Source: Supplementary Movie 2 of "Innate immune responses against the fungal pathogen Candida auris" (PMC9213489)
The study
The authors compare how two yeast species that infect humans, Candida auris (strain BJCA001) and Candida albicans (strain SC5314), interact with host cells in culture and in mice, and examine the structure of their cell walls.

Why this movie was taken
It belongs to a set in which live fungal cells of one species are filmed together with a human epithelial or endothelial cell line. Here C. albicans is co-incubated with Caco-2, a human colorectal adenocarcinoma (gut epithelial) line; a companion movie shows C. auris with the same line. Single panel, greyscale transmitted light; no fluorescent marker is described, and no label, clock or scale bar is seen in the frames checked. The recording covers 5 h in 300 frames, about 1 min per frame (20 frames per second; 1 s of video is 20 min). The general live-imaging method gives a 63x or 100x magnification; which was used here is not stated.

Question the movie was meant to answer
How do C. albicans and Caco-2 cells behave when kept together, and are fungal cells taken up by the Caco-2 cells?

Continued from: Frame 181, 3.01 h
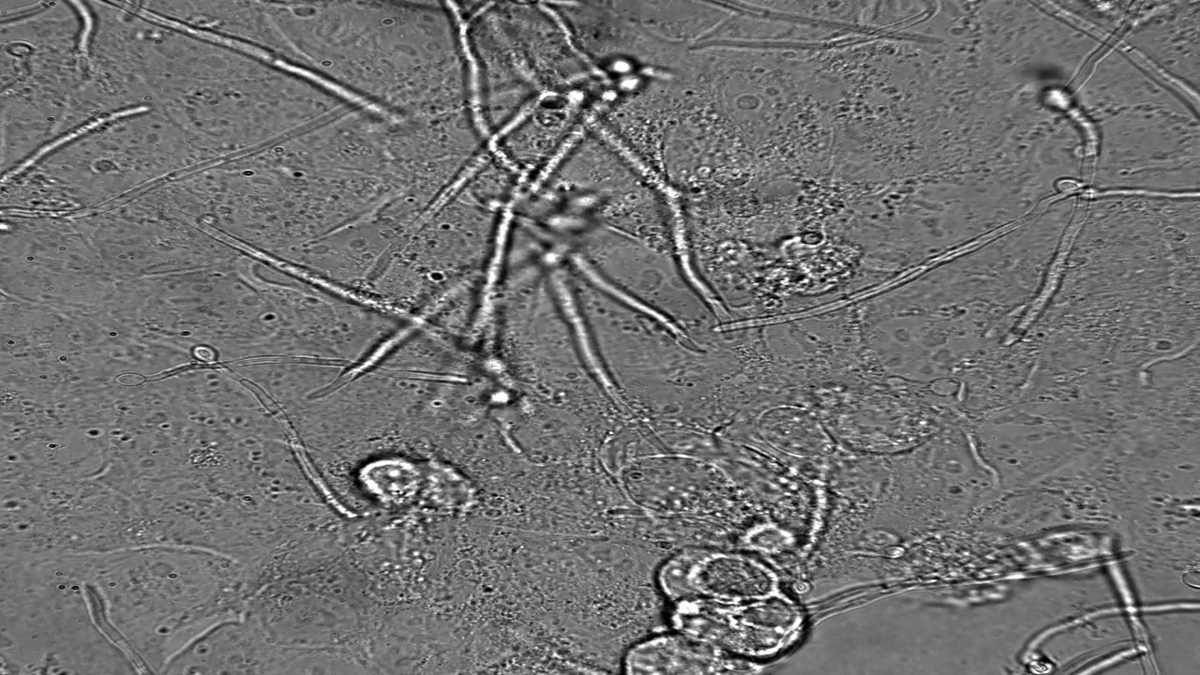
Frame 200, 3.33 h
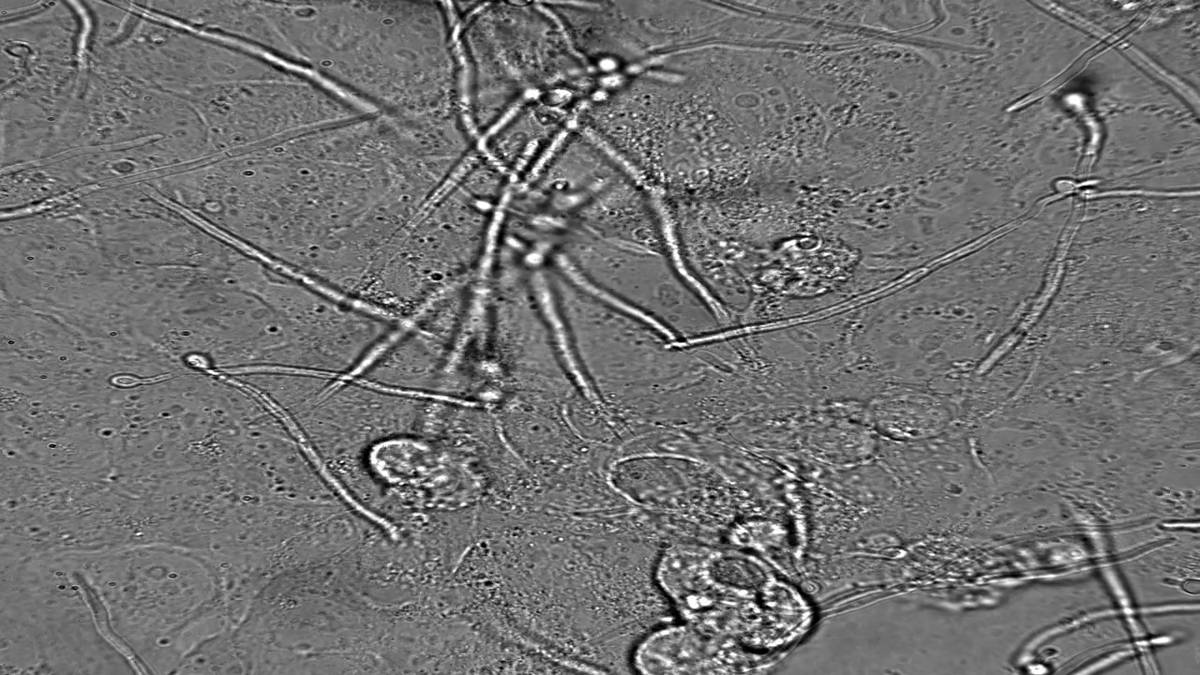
*C. albicans* tips are now growing past the things they meet, which points to continued apical growth rather than arrest on contact. From a nearly fixed mother, the lower-left germinated pair's hypha advances by a few hyphal widths beside the smaller rounded Caco-2 group, over the place where the lower cell had been. The crisp cell in the group keeps its border. Both of this pair's filaments change from faint double lines to sharp, bright shafts over the interval, along their length rather than only at the tips. A hypha over the sheet can therefore change contrast by shifting height, so faintness alone should not be read as entry. The branched group's hypha meets the end of a central-cluster hypha by about 3.2 h and now overlaps it, with no sign that either fuses with the other.

At the lower gap, hyphae now project beyond the spread Caco-2 cell, which keeps its bulky, angular far end. In the larger rounded group, a clear compartment shrinks gradually and the cells' mutual border becomes harder to trace, suggesting stress or compaction, although rotation or refocusing could contribute. No engulfment or definite lysis is visible.

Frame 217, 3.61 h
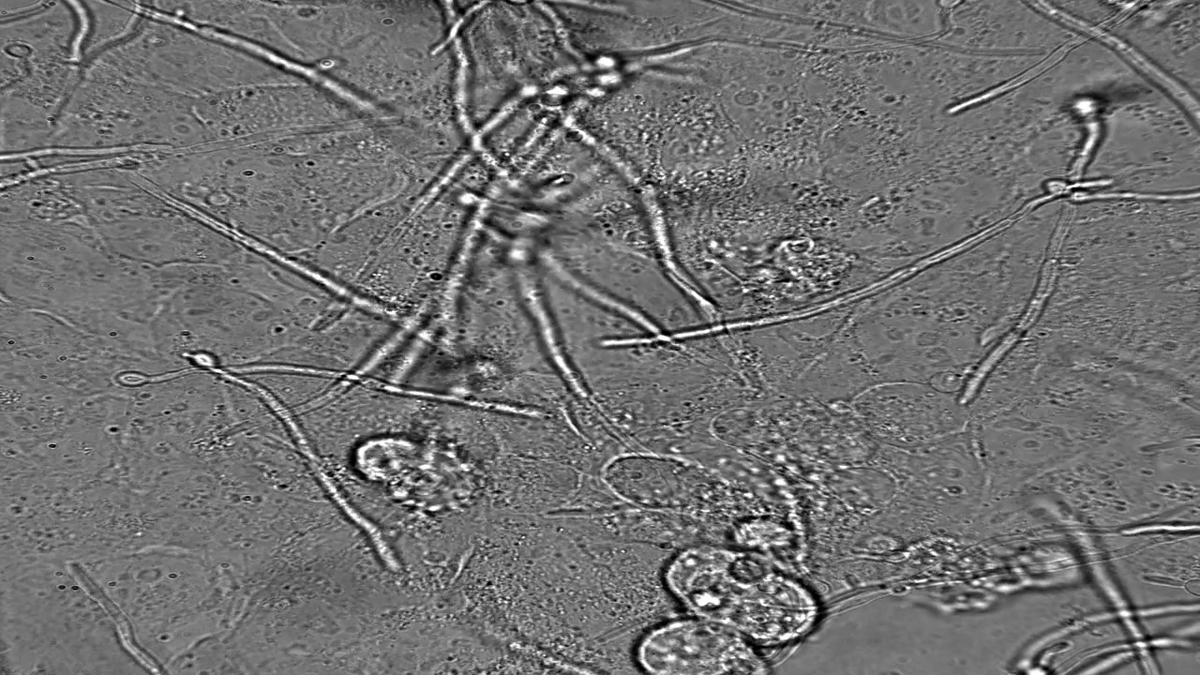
*C. albicans* tips keep advancing at a steady pace. The branched group's hypha passes beyond its crossing with the central cluster by roughly two yeast diameters. From a nearly fixed mother, the lower-left pair lengthens both its filaments, and from about 3.5 h one of its mothers also starts a short tube at its opposite end, a new growth site.

The cluster hypha aimed at the vacuolated cell keeps its bright shaft ending in almost the same place, while a faint double line beyond it lengthens. Elsewhere, two faint cluster hyphae reach sharper shafts, apparently pass beneath them, and emerge on the far side by about 3.4 h. These tips are clearly still growing, at a lower level than the sharp filaments. Growth within or beneath Caco-2 cells would put them there, but so would growth along the dish or a simple depth difference.

The larger rounded Caco-2 group resolves into smoother, more separate spheres, suggesting further rounding and loosened contacts rather than lysis. The spread gap cell keeps its bulky far end, but this part steadily blurs, probably as the cell rounds or is lifted out of focus beside the hyphae. No engulfment is visible.

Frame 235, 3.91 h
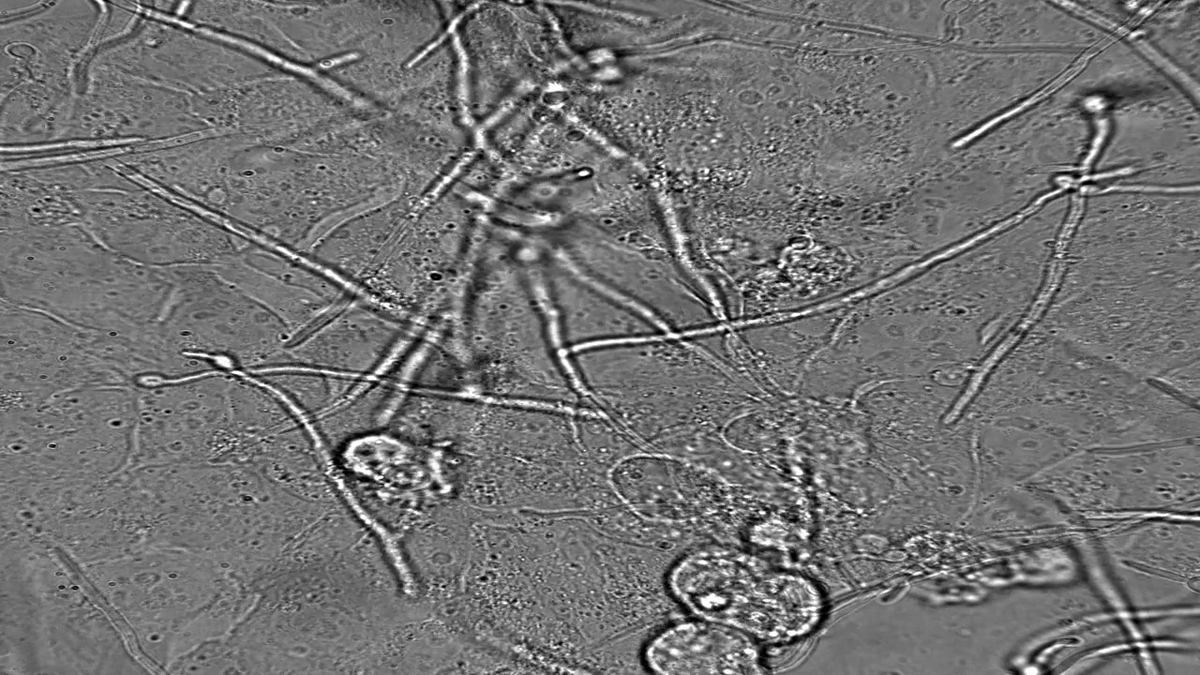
*C. albicans* keeps extending and now also branches: a small bump on the long hypha beyond the upper-left of the cluster becomes a short side filament, meaning a second growth site has been set up behind the main tip. The branched group's tip meets a cluster hypha by about 3.8 h and ends at its shaft, while the lower-left pair's free tip keeps advancing until it overlaps that hypha's faint continuation. Neither contact establishes fusion.

Three cluster hyphae now continue past their bright shafts as faint double lines, two of them lengthening toward the vacuolated Caco-2 cell. That strengthens the case for growth within or beneath the sheet, although depth could still contribute.

The smaller rounded Caco-2 group shrinks gradually, its granular part turning ragged, as an out-of-focus hypha approaches from the cluster. The granular cell beside the right-hand hyphae also compacts. Both probably reflect stress or dying, but contraction could look alike. No engulfment is visible.

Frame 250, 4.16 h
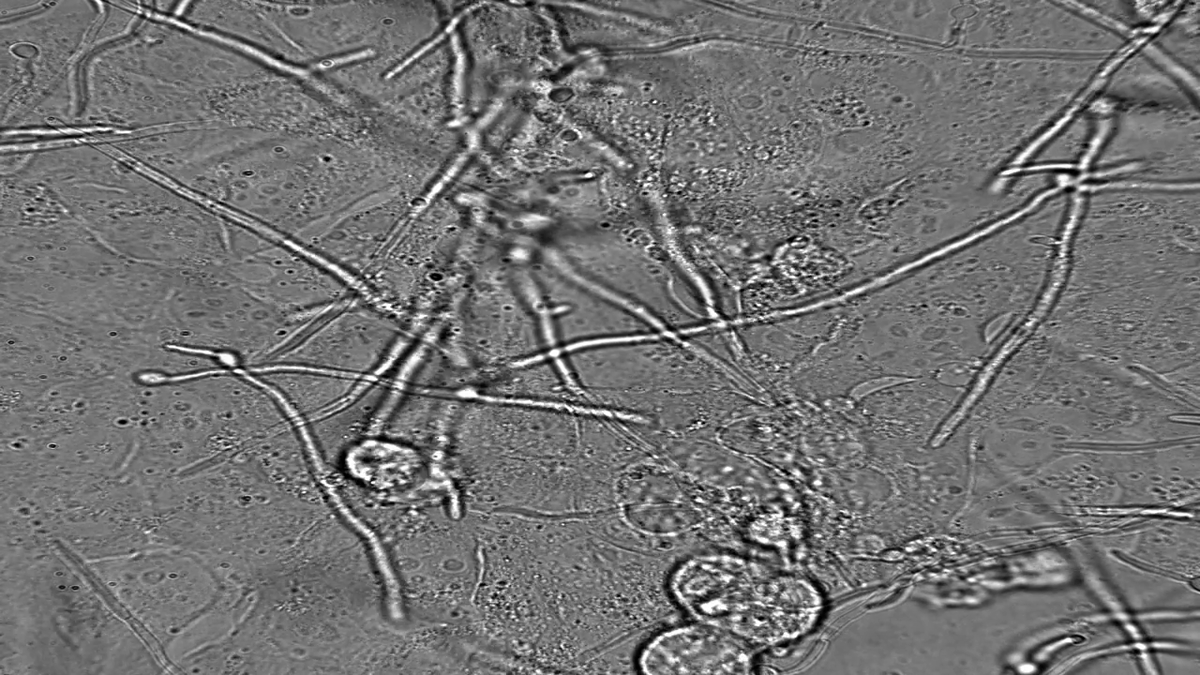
*C. albicans* keeps extending and branching, and an open question about fusion is now answered. The branched group's hypha, which had ended on a cluster hypha's shaft, crosses that shaft by about 4.05 h and keeps growing, so the meeting was a crossing and not a fusion. On the crossed hypha, a bump present by 4.00 h becomes a short side branch, while the earlier branch at upper left also lengthens. An upper-right filament swings sideways between about 4.03 and 4.11 h onto the branched group's mother region, faster than tip growth here, so it was probably released or pushed.

The cluster hypha near the smaller rounded Caco-2 group emerges past its ragged part by about 4.00 h. That part shrinks to remnants around the filament, while the neighbouring cell keeps a crisp border, suggesting local collapse or detachment, although penetration is unproven. The bright-to-faint transitions persist along several cluster hyphae, still compatible with entry into the sheet. No engulfment is visible.

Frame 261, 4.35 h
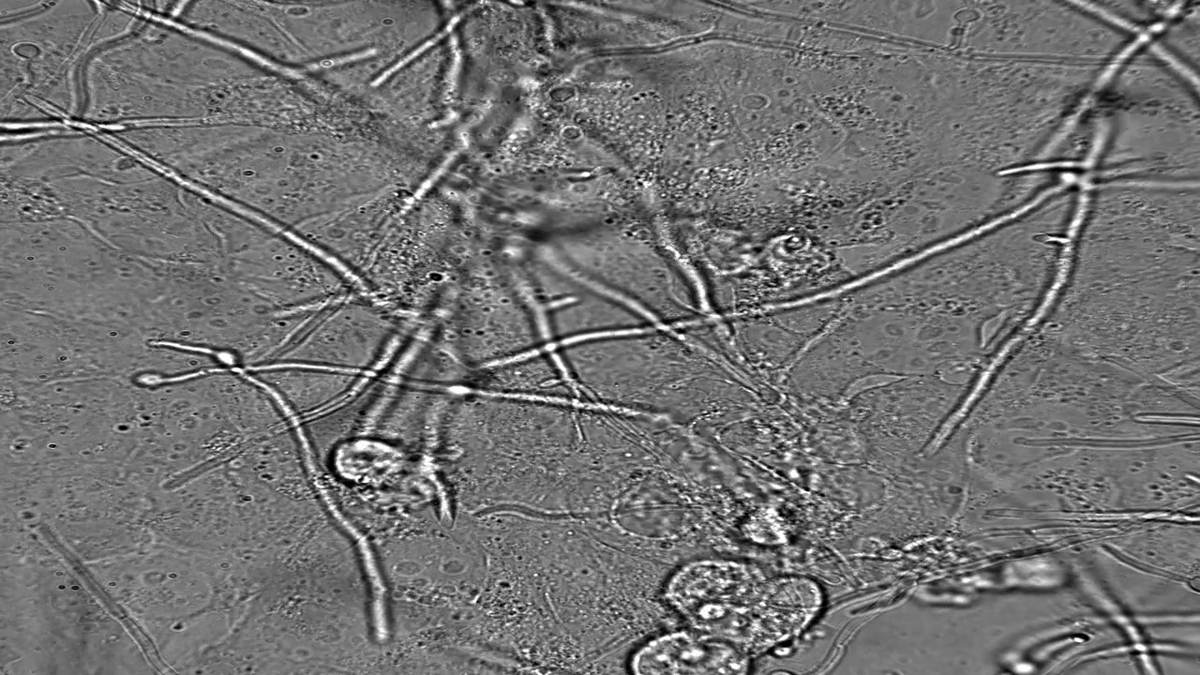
*C. albicans* is now filling the space between its main hyphae by branching. The side branch on the crossed cluster hypha roughly doubles in length, and a small stub appears lower on the same shaft. A thin line just below does not lengthen, so it is more likely a Caco-2 membrane fold than another branch. Older tips keep going too: the lower-left pair's outer hypha advances past the smaller rounded Caco-2 group.

Its other hypha reaches the edge of the granular vacuolated cell and continues there as a bright shaft, so contact does not visibly arrest it and no loss of contrast marks entry. A broad, blurred track does appear inside that cell from about 4.2 h, but it shows first deep in the cell and last near this tip, and spreads far faster than tips grow here. It is therefore not this hypha's continuation; an older filament over the cell may have swung, or a fold come into view.

The compact granular cell beside the right-hand hyphae becomes more ragged, and the remnants beside the smaller rounded group reshape around the filament, suggesting continuing damage. The rounded cells nearby and in the larger group keep clear borders, so injury appears local. No engulfment is visible.

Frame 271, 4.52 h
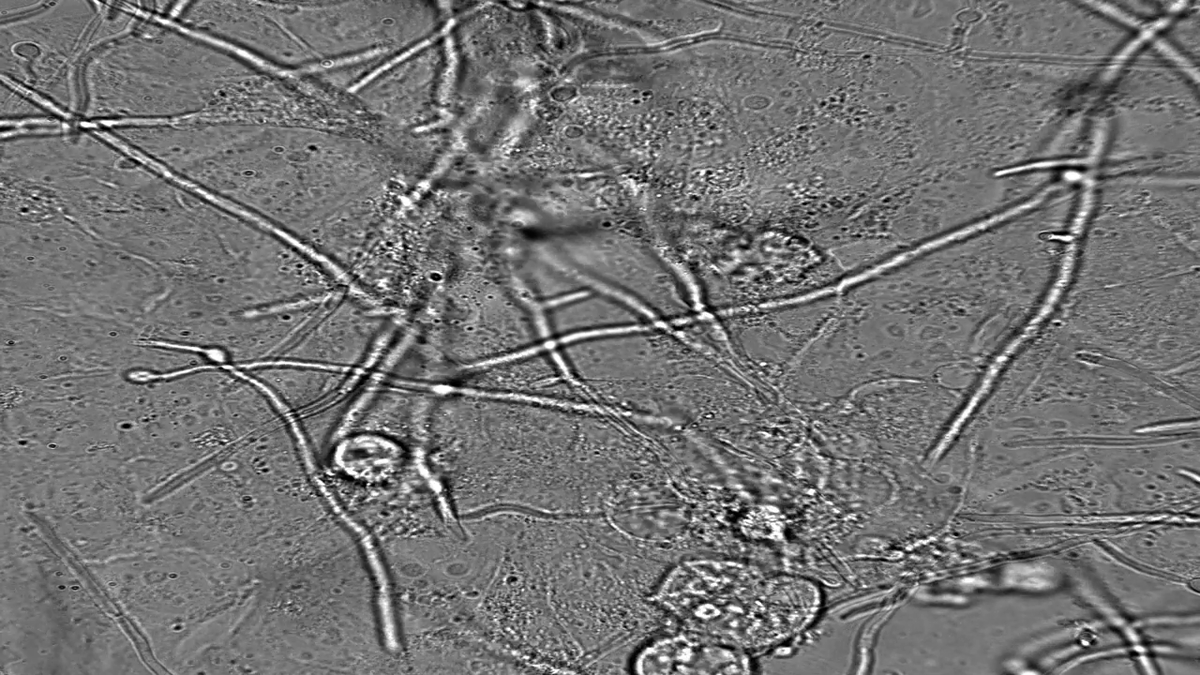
*C. albicans* is still extending its tips and young branches. The side branch on the crossed cluster hypha reaches farther toward the neighbouring shaft, and the side filament beyond the upper-left of the cluster also gains length. The lower-left pair's outer hypha advances past the smaller rounded group as its mother edges backward, so some growth is probably converted to recoil. The thin line below the crossed hypha fades by about 4.43 h; because hyphae do not normally retract, this fits a Caco-2 membrane fold or a change of focus.

Caco-2 damage near hyphae appears to be progressing. Granules become coarser around the cluster's shafts and under the upper-left hypha, and the remnants by the smaller rounded group dwindle around the filament. The compact cell beside the right-hand hyphae loses fine granules but keeps a bold outline, so it has not collapsed. Stressed or dying cells would fit, though focus could contribute. The adjacent rounded cell keeps a crisp border. The larger group looks flatter and more granular but keeps its outer outline, so rupture is not shown. No engulfment is visible.

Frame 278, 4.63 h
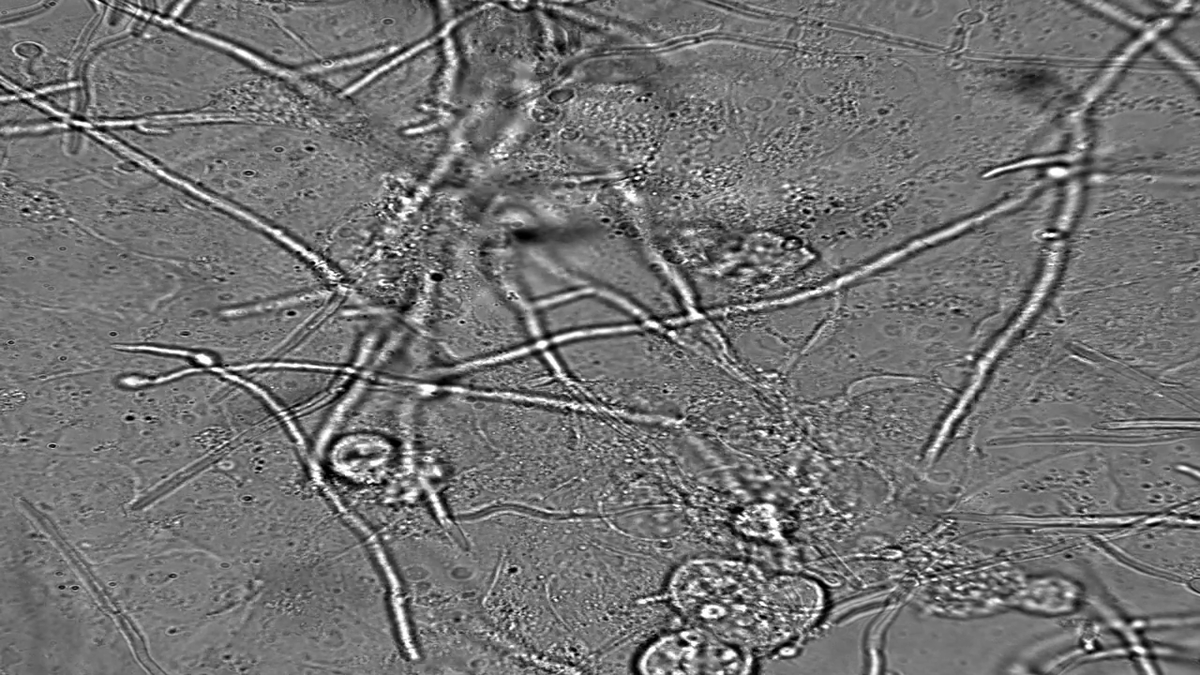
*C. albicans* filaments are now dense enough to push on one another. The right-hand filament's upper shaft shifts sideways and kinks between about 4.58 and 4.60 h, carrying the branched group's mother along while its far tip barely moves. This is too abrupt for tip growth, and probably reflects growth force building against held ends until the filament slipped or buckled. Elsewhere growth is steady: the lower-left pair's outer tip advances as its mothers are pushed backward, and the crossed hypha's side branch now meets the neighbouring shaft, which does not show fusion.

At the lower gap, the spread Caco-2 cell that had been blurred snaps back into focus within about a minute at 4.53 h, as a coarse granular mass still ending in a rounded protrusion. It had probably been lifted and then dropped or slipped free of the hyphae, so it is loosely attached and perhaps dying, but it has not broken up. The granular remnants around the filament by the smaller rounded group reappear as a clump, so their earlier dwindling was at least partly focus or displacement. The adjacent rounded cell keeps its border, and no engulfment is visible.

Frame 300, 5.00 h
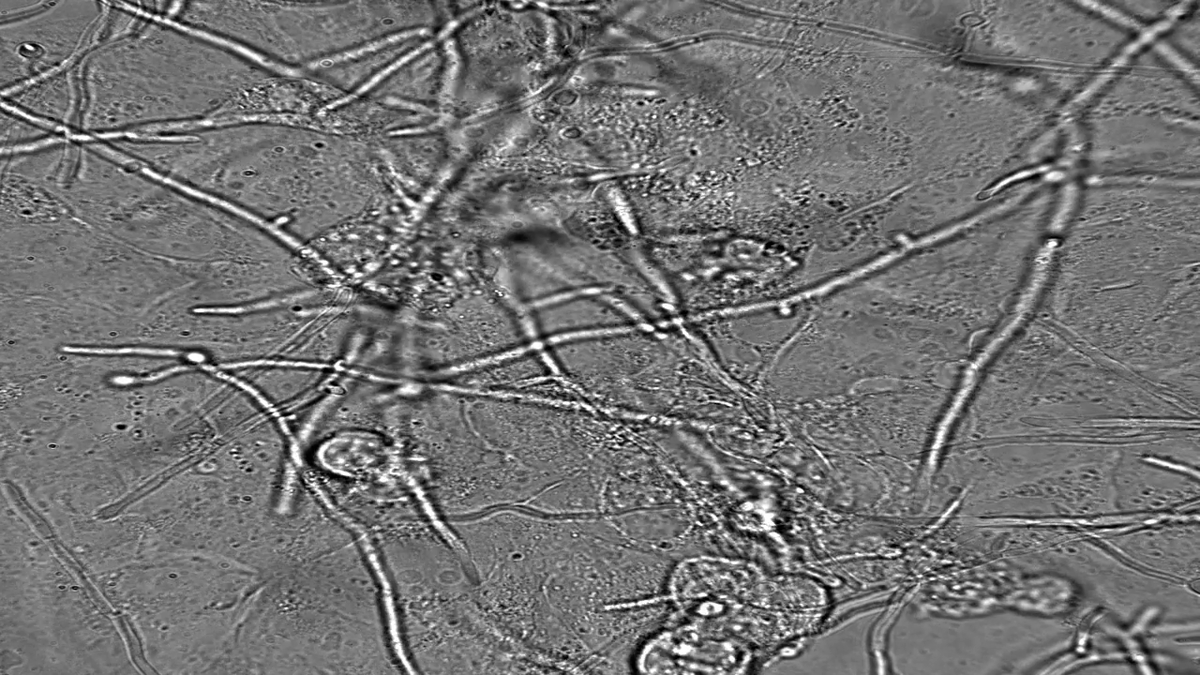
*C. albicans* ends the recording still growing and setting up more branch sites. Small buds appear on the branched group's long hypha, mostly by about 4.82–4.88 h, and another is clear on the upper-left hypha by 5.00 h. They probably mark new polarity sites behind the main tips, where secretion is redirected. The lower-left pair's free filament gains several hyphal widths, and a cluster hypha emerges past the smaller rounded Caco-2 cell by about 4.82 h. That cell loses its even, circular outline, probably deformed by the filaments around it, although focus contributes.

A filament also lengthens outward from the larger rounded group. Its origin is hidden, but covered fungus is probably still growing, so covering has not contained it. That group looks flatter yet keeps its outline. Granules coarsen around the central shafts and under the upper-left hypha, suggesting continuing Caco-2 damage.

Over five hours, the evidence favours overgrowth with local injury. Penetration is possible but rests on contrast that also changes with height. The closest thing to uptake is the yeast the gap-edge margin passed, still a faint oval there; no engulfing membrane has been seen, and transmitted light cannot exclude internalised segments.

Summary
*C. albicans* met the Caco-2 sheet as yeast (0 h) and converted to hyphae within about 15–20 minutes, on bare substrate as well as over cells, so epithelial contact was not required. Warm medium acting through cAMP–PKA and Efg1 is the probable trigger. Polarised secretion then extended tubes at near-constant width. Where tips were held, apical growth drove mothers backward (clearest 1.4–3.0 h); where mothers were held, tips advanced. Hyphae reached the gap cell by about 1.6 h, and colonies met and crossed from 2.9 h. Faint double-walled continuations lengthened over Caco-2 cells from about 1.7 h, probably at a lower level than the sharp shafts. New growth sites appeared on a mother from about 3.5 h and on shafts from about 3.7 h, with more buds by 4.8–5.0 h.

The Caco-2 cells did not contain this growth. One cell of the smaller rounded group flattened or collapsed between about 2.0 and 3.0 h, before a hypha reached it. The gap cell narrowed and probably lifted, then dropped back into focus at 4.53 h, and granules coarsened around central and upper-left shafts. Part of the sheet and the larger rounded group persisted to 5 h.

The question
Partly answered. The movie clearly shows how the partners behave together: *C. albicans* germinates, overgrows and crosses the epithelial cells and branches among them, while some nearby Caco-2 cells deteriorate. Uptake is not settled. I saw no membrane closing around a yeast or hypha. Two kinds of covering are candidates: the larger rounded group slid over yeasts from about 0.5 h, with tubes still projecting, and at about 1.0 h the gap-edge margin passed a germinated yeast, which then stayed as a faint oval. Entry is also unproven, because whole hyphae gained or lost contrast without reaching or leaving a cell. In other work enterocytes were invaded by active penetration and did not endocytose the fungus (PMC3351431), although immature or altered tight junctions allowed endocytosis (PMC4775037), which matters for a patchy sheet like this one.

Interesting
1. A yeast overtaken by the advancing Caco-2 margin (about 1.0 h). It dimmed as the margin passed and no clear outgrowth followed. This could be uptake or simple covering; low confidence in either. Differential inside/outside antibody staining with a membrane dye and z-stacks would decide, with cytochalasin D to separate induced endocytosis from penetration.

2. Tip anchoring that converts growth into recoil. Mothers slid backward while tips barely moved, and a filament kinked abruptly at about 4.6 h. In elastomer chambers, mothers are likewise pushed back when filaments penetrate, and filaments buckle (PMC7488538), so held tips here may mark resistance to entry. I am confident of the recoil but unsure of the hold. Traction force microscopy and *als3* mutants would help.

3. Uneven Caco-2 injury, some of it before contact. One rounded cell deteriorated with no hypha touching it, while its neighbour kept its border until late. Rounded and granular cells are also present in the companion *C. auris* movie, where no hyphae form, so poor initial health is plausible. Candidalysin, which is needed for enterocyte damage (PMC5989070), or mechanical stress could add to it; low confidence. Propidium iodide and calcium imaging with *ece1* mutants, plus a fungus-free control, would distinguish them.

